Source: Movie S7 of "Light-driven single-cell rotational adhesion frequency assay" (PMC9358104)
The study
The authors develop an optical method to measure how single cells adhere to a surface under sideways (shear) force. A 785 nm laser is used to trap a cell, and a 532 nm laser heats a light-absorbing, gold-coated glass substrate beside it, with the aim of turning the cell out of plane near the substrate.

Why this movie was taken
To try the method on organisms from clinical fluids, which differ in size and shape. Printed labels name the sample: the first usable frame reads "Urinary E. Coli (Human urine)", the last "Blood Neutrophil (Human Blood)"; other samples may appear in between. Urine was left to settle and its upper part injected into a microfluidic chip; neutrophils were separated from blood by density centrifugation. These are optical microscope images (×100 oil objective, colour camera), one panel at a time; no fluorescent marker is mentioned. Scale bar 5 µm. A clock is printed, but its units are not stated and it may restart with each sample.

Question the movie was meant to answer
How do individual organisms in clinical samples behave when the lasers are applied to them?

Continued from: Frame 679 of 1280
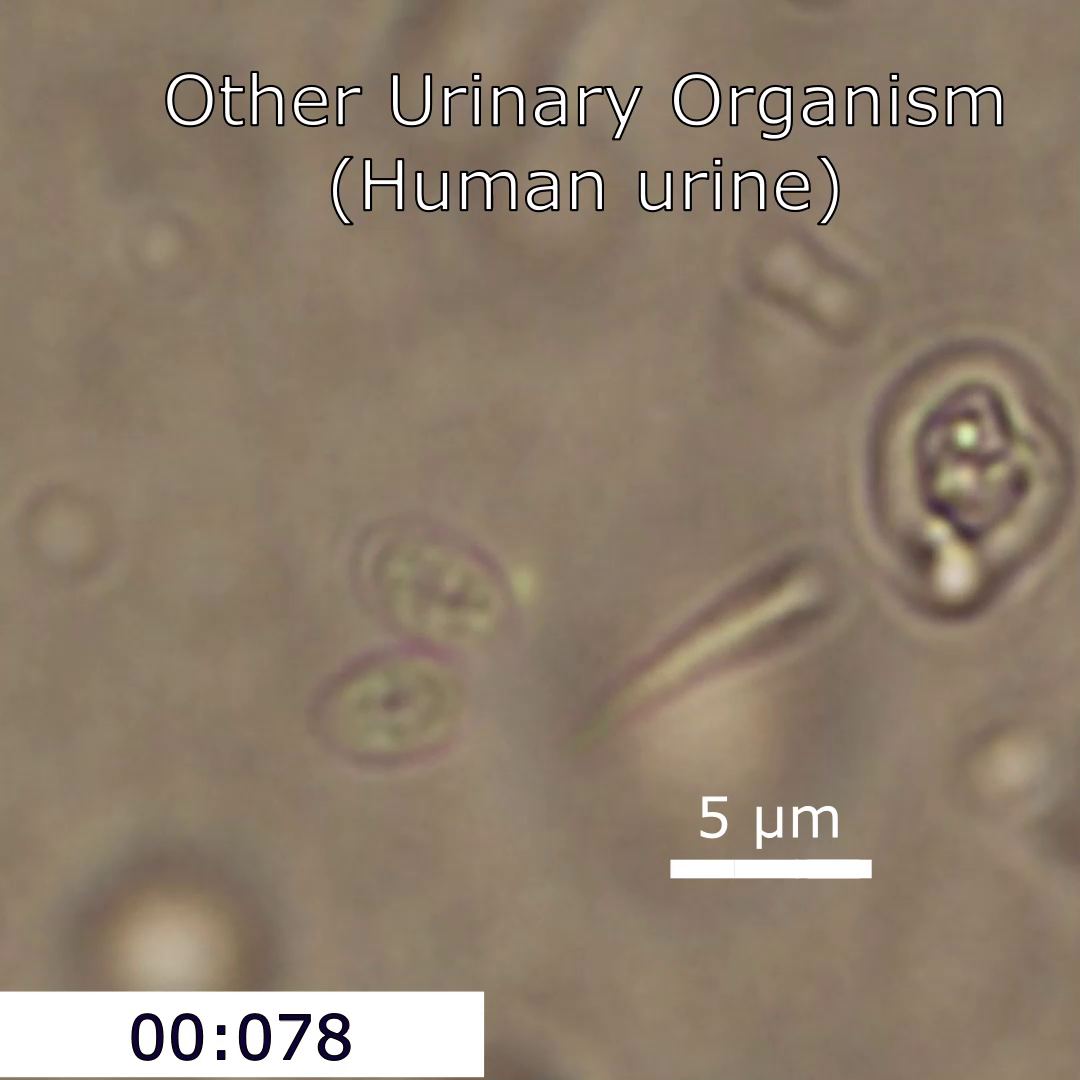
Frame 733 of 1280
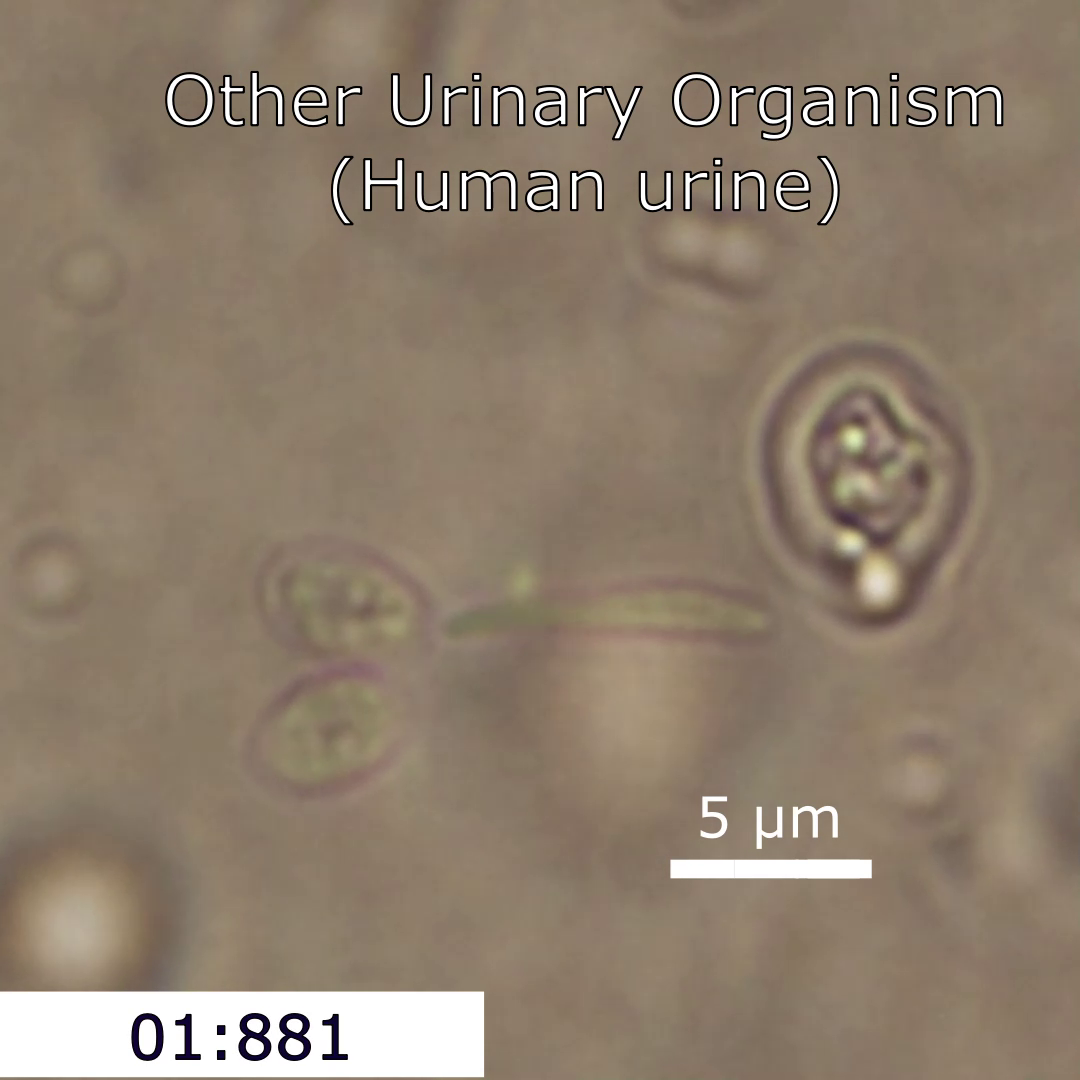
The filament is settling flat into the plane of the two yeasts, the reverse of an out-of-plane turn. It swings clockwise by about 30°, mostly before 01:3, then its far end sharpens and its visible length grows from about 7 to 8 µm, as expected when a tilted rod levels. Flat, it tapers at both ends and is about 1.3 µm wide; the blunt end seen earlier was a tilt effect. A fusiform bacterium or elongated yeast-like cell would fit.

All the cells shift about 2-2.5 µm the same way while the bright patch stays put, as a laser focus would, so a stage move or flow is carrying cells past it. The filament now lies beside it near one end. Laser forces may have aligned it, but drag or thermal turning remains possible, and trapping is unproven.

The yeasts turn together about 15-20° counterclockwise with unchanged spacing, which strengthens the case for wall contact holding them.

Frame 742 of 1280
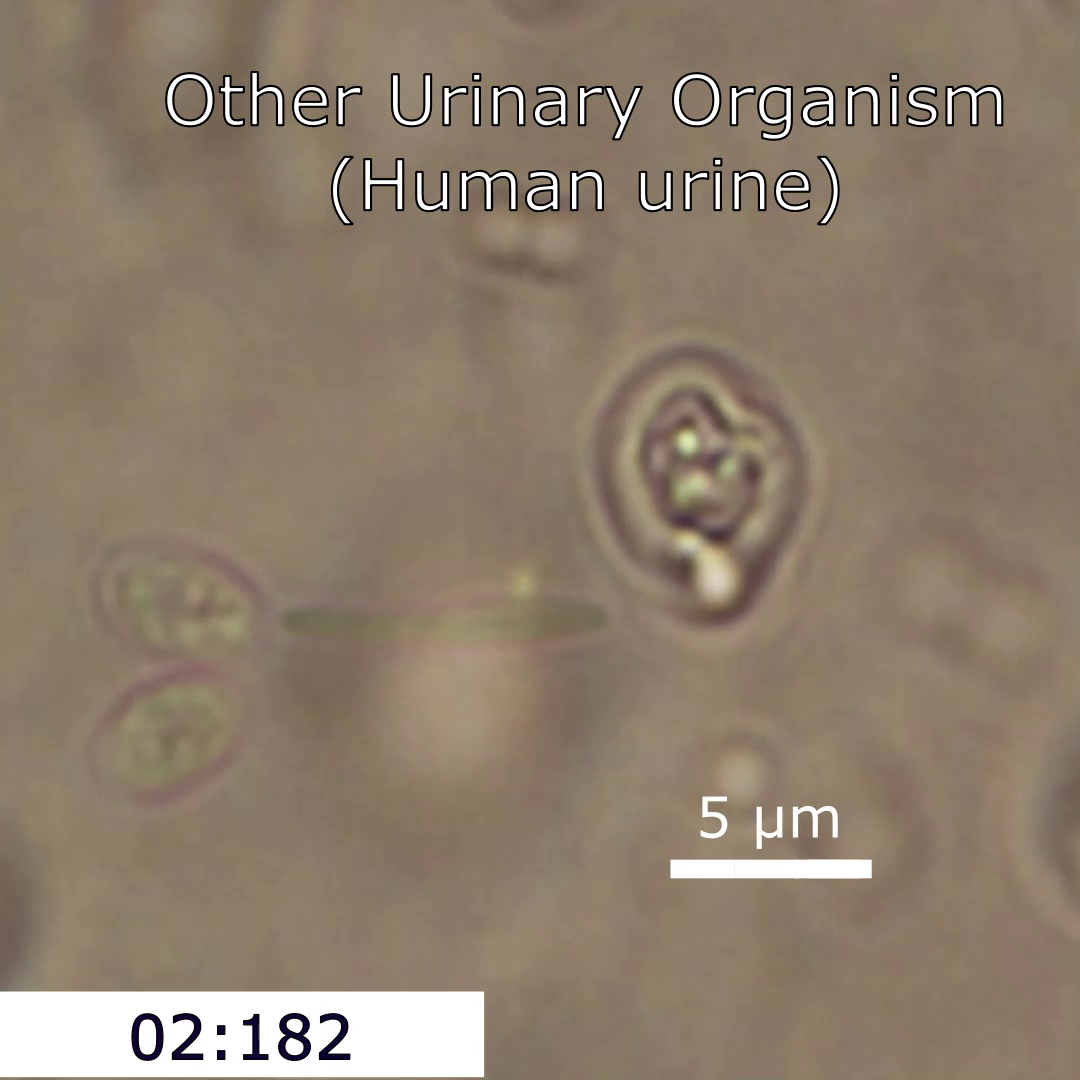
The cells are being carried together, with no sign of any one of them driving its own movement. Yeasts, filament and large granular cell all travel about 4 µm in 0.3 clock units, fastest mid-interval and slowing at the end, while their spacing and angles hardly change. Diffusion is too slow and too random for this. Blurred bodies at other heights move by nearly the same amount, so a stage move fits better than flow near a wall, which should carry cells at different heights at different speeds.

The bright patch stays fixed in the field while the filament slips past it, so the patch shifts from about 2 µm from the yeast end to about 2 µm from the other end. If it is the laser focus, it is not gripping the filament at one point, which weakens the case for trapping. The large cell also nears the patch, making it a stronger candidate target than I suggested.

The filament keeps its 8 µm length, and both ends now look similarly sharp, so it has probably levelled slightly more rather than turned out of plane.

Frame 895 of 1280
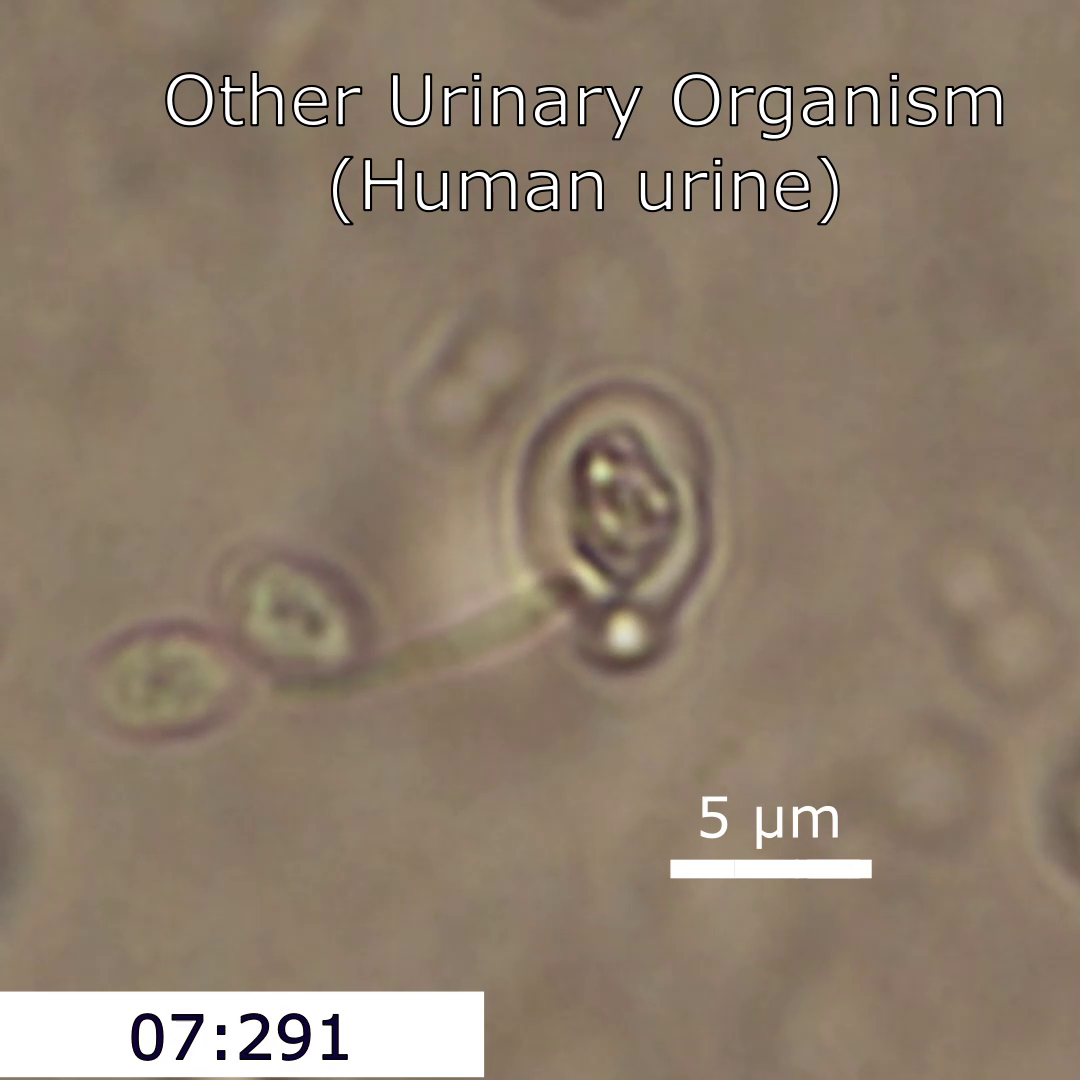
The filament is now held near one end and swings about it, which fits an optical trap better than the passive drift I favoured last time. As it turns counterclockwise by about 30°, until roughly 04:8, its end nearest the large cell draws back to the stationary bright patch and stays there until about 06:4. The free end looks brighter and sharper-edged mid-interval, suggesting a slight tilt, but length stays near 8 µm, so no large out-of-plane turn occurs. It then swings back about 10°.

The large cell moves about 2 µm toward the filament and meets its end by 07:3, while the upper yeast approaches the other end from the opposite side. Such convergence argues against stage motion alone; heating-driven flow or optical attraction probably contributes. Contact does not prove adhesion.

The upper yeast, now several micrometres from the laser focus, begins to tip up: after about 04:8 its oval shortens toward a rounder, darker-rimmed outline, as an elongated cell looks when seen more nearly end-on. Contact with its neighbour and the filament may push it over; flow is another possibility. The pair's axis also rotates about 60° clockwise, yet the lower cell turns only about 25°, so the yeasts slide or roll around each other, weakening my case for firm wall attachment.

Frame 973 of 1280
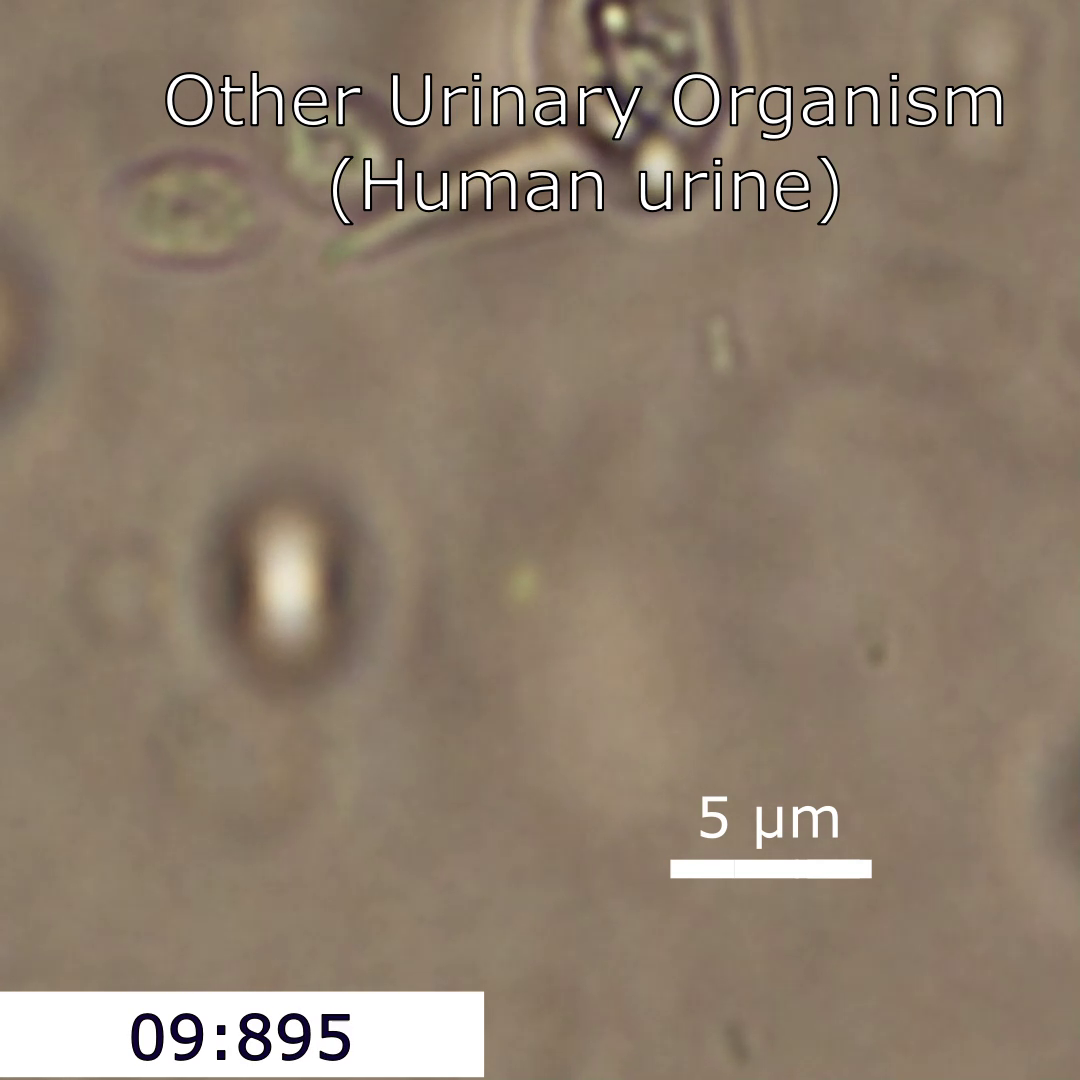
The cells behave as a loosely joined group that slips off the presumed laser focus, so I should soften my claim that the filament was trapped. The bright patch still overlies its end at 07:7, but by 08:2 the filament has moved off it, and the patch later sits alone in open fluid. That supports an optical spot, perhaps too weak to hold a filament linked to other cells.

Yeasts, filament and large cell move about 3.5 µm together by 08:2, pause, then jump roughly 8 µm between 08:6 and 09:0. Blurred bodies shift by similar amounts, so the stage probably moved. The group keeps its spacing throughout, fitting contact or weak adhesion between cells, or shared attachment to the substrate. The filament's large-cell end broadens and blurs while its yeast end sharpens, suggesting slight tilt, not a clear out-of-plane turn.

After the jump, a refractile, out-of-focus body turns about 10° and drifts roughly 1 µm while the group stays put. It is therefore probably loose; whether the laser influences it is unclear.

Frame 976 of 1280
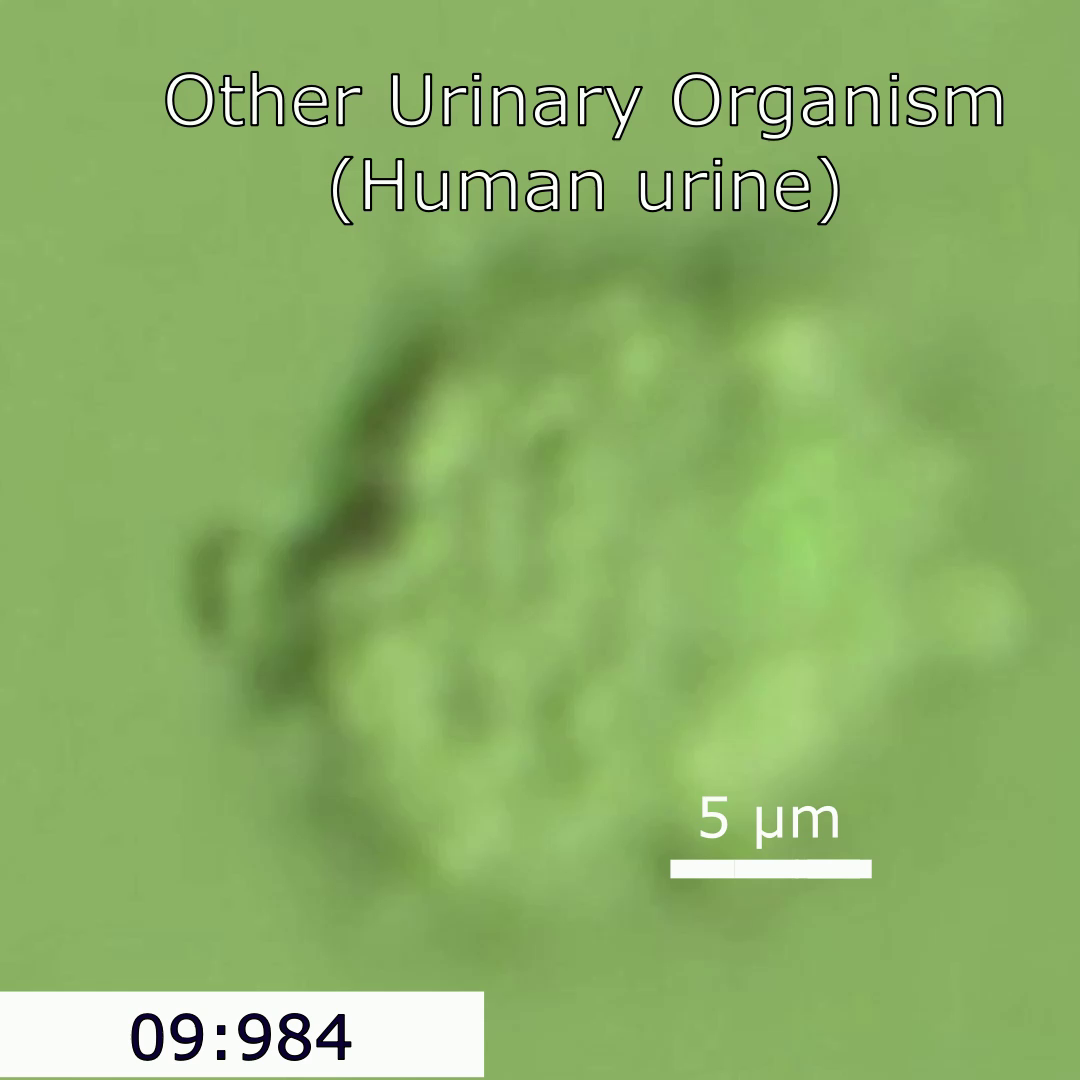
The movie has cut to a different, much larger cell, so the filament sequence ended without a clear out-of-plane turn. The label still reads "Other Urinary Organism" and the clock runs on, but both may lag the cut. The cell's size, granularity and irregular outline suggest a white blood cell, perhaps the neutrophil named in the final label. A urinary leukocyte or epithelial cell remains possible.

The main body spans about 15-17 µm if the scale bar still applies, large for a neutrophil in suspension but plausible if it is flattened or spreading. Unlike the walled microbes, an animal cell takes its shape from a membrane over an actin cortex. The rounded projections on opposite sides could be blebs, where membrane lifts off the cortex, or short pseudopods pushed out by actin. The coarse interior probably reflects granules and nuclear lobes, though no nucleus is distinct.

The brighter patch within one side may be 532 nm light, but trapping, adhesion and turning cannot yet be judged.

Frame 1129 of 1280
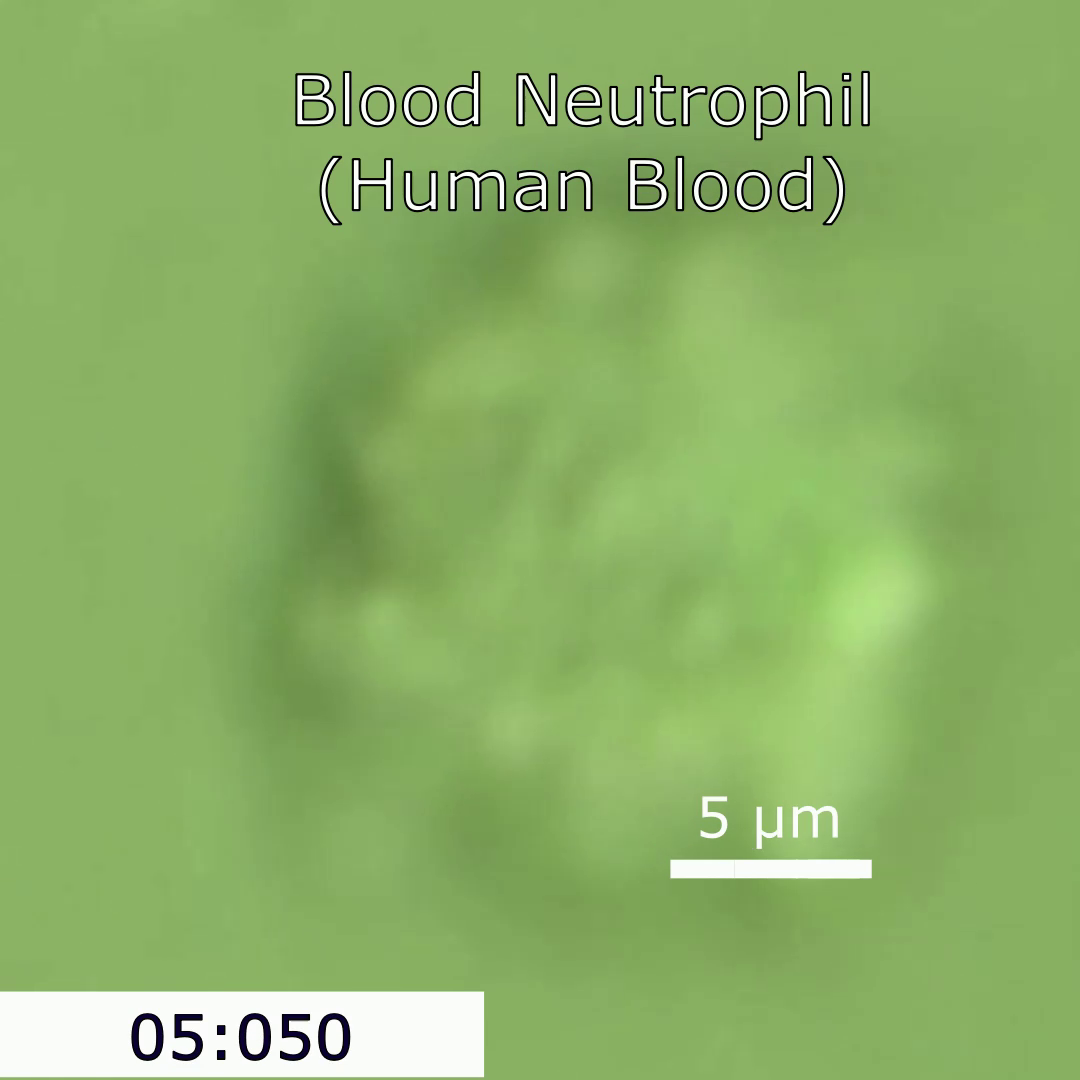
The neutrophil is rolling out of plane, with its upper face moving toward the bright patch. The dark base of the projection on the far side can be followed from the rim onto the upper face: it is still at the rim at 00:5, about 4 µm inward by 00:7 and about 7 µm inward by 01:0, while the opposite projection passes out of view. The surface relief moves the same way with it, although the cell itself shifts only 1-2 µm.

Actin-driven ruffling or bleb retraction would hardly carry a whole face in one direction this fast if the clock is in seconds, though focus changes contribute. In this group's method, flow along the heated substrate turns a cell held by the trap (PMC10189788), which could supply the torque; the flow is not visible here. The roll is uneven, with brief reversals. By 05:0 the net surface travel is very roughly 14 µm, perhaps a third of a turn for a cell this wide, and from 04:1 to 05:0 there is little net movement, so turning has probably slowed.

Such movement argues against firm spreading, which I earlier allowed. In vessels, neutrophils roll on selectins; weak, nonspecific contacts are likelier here.

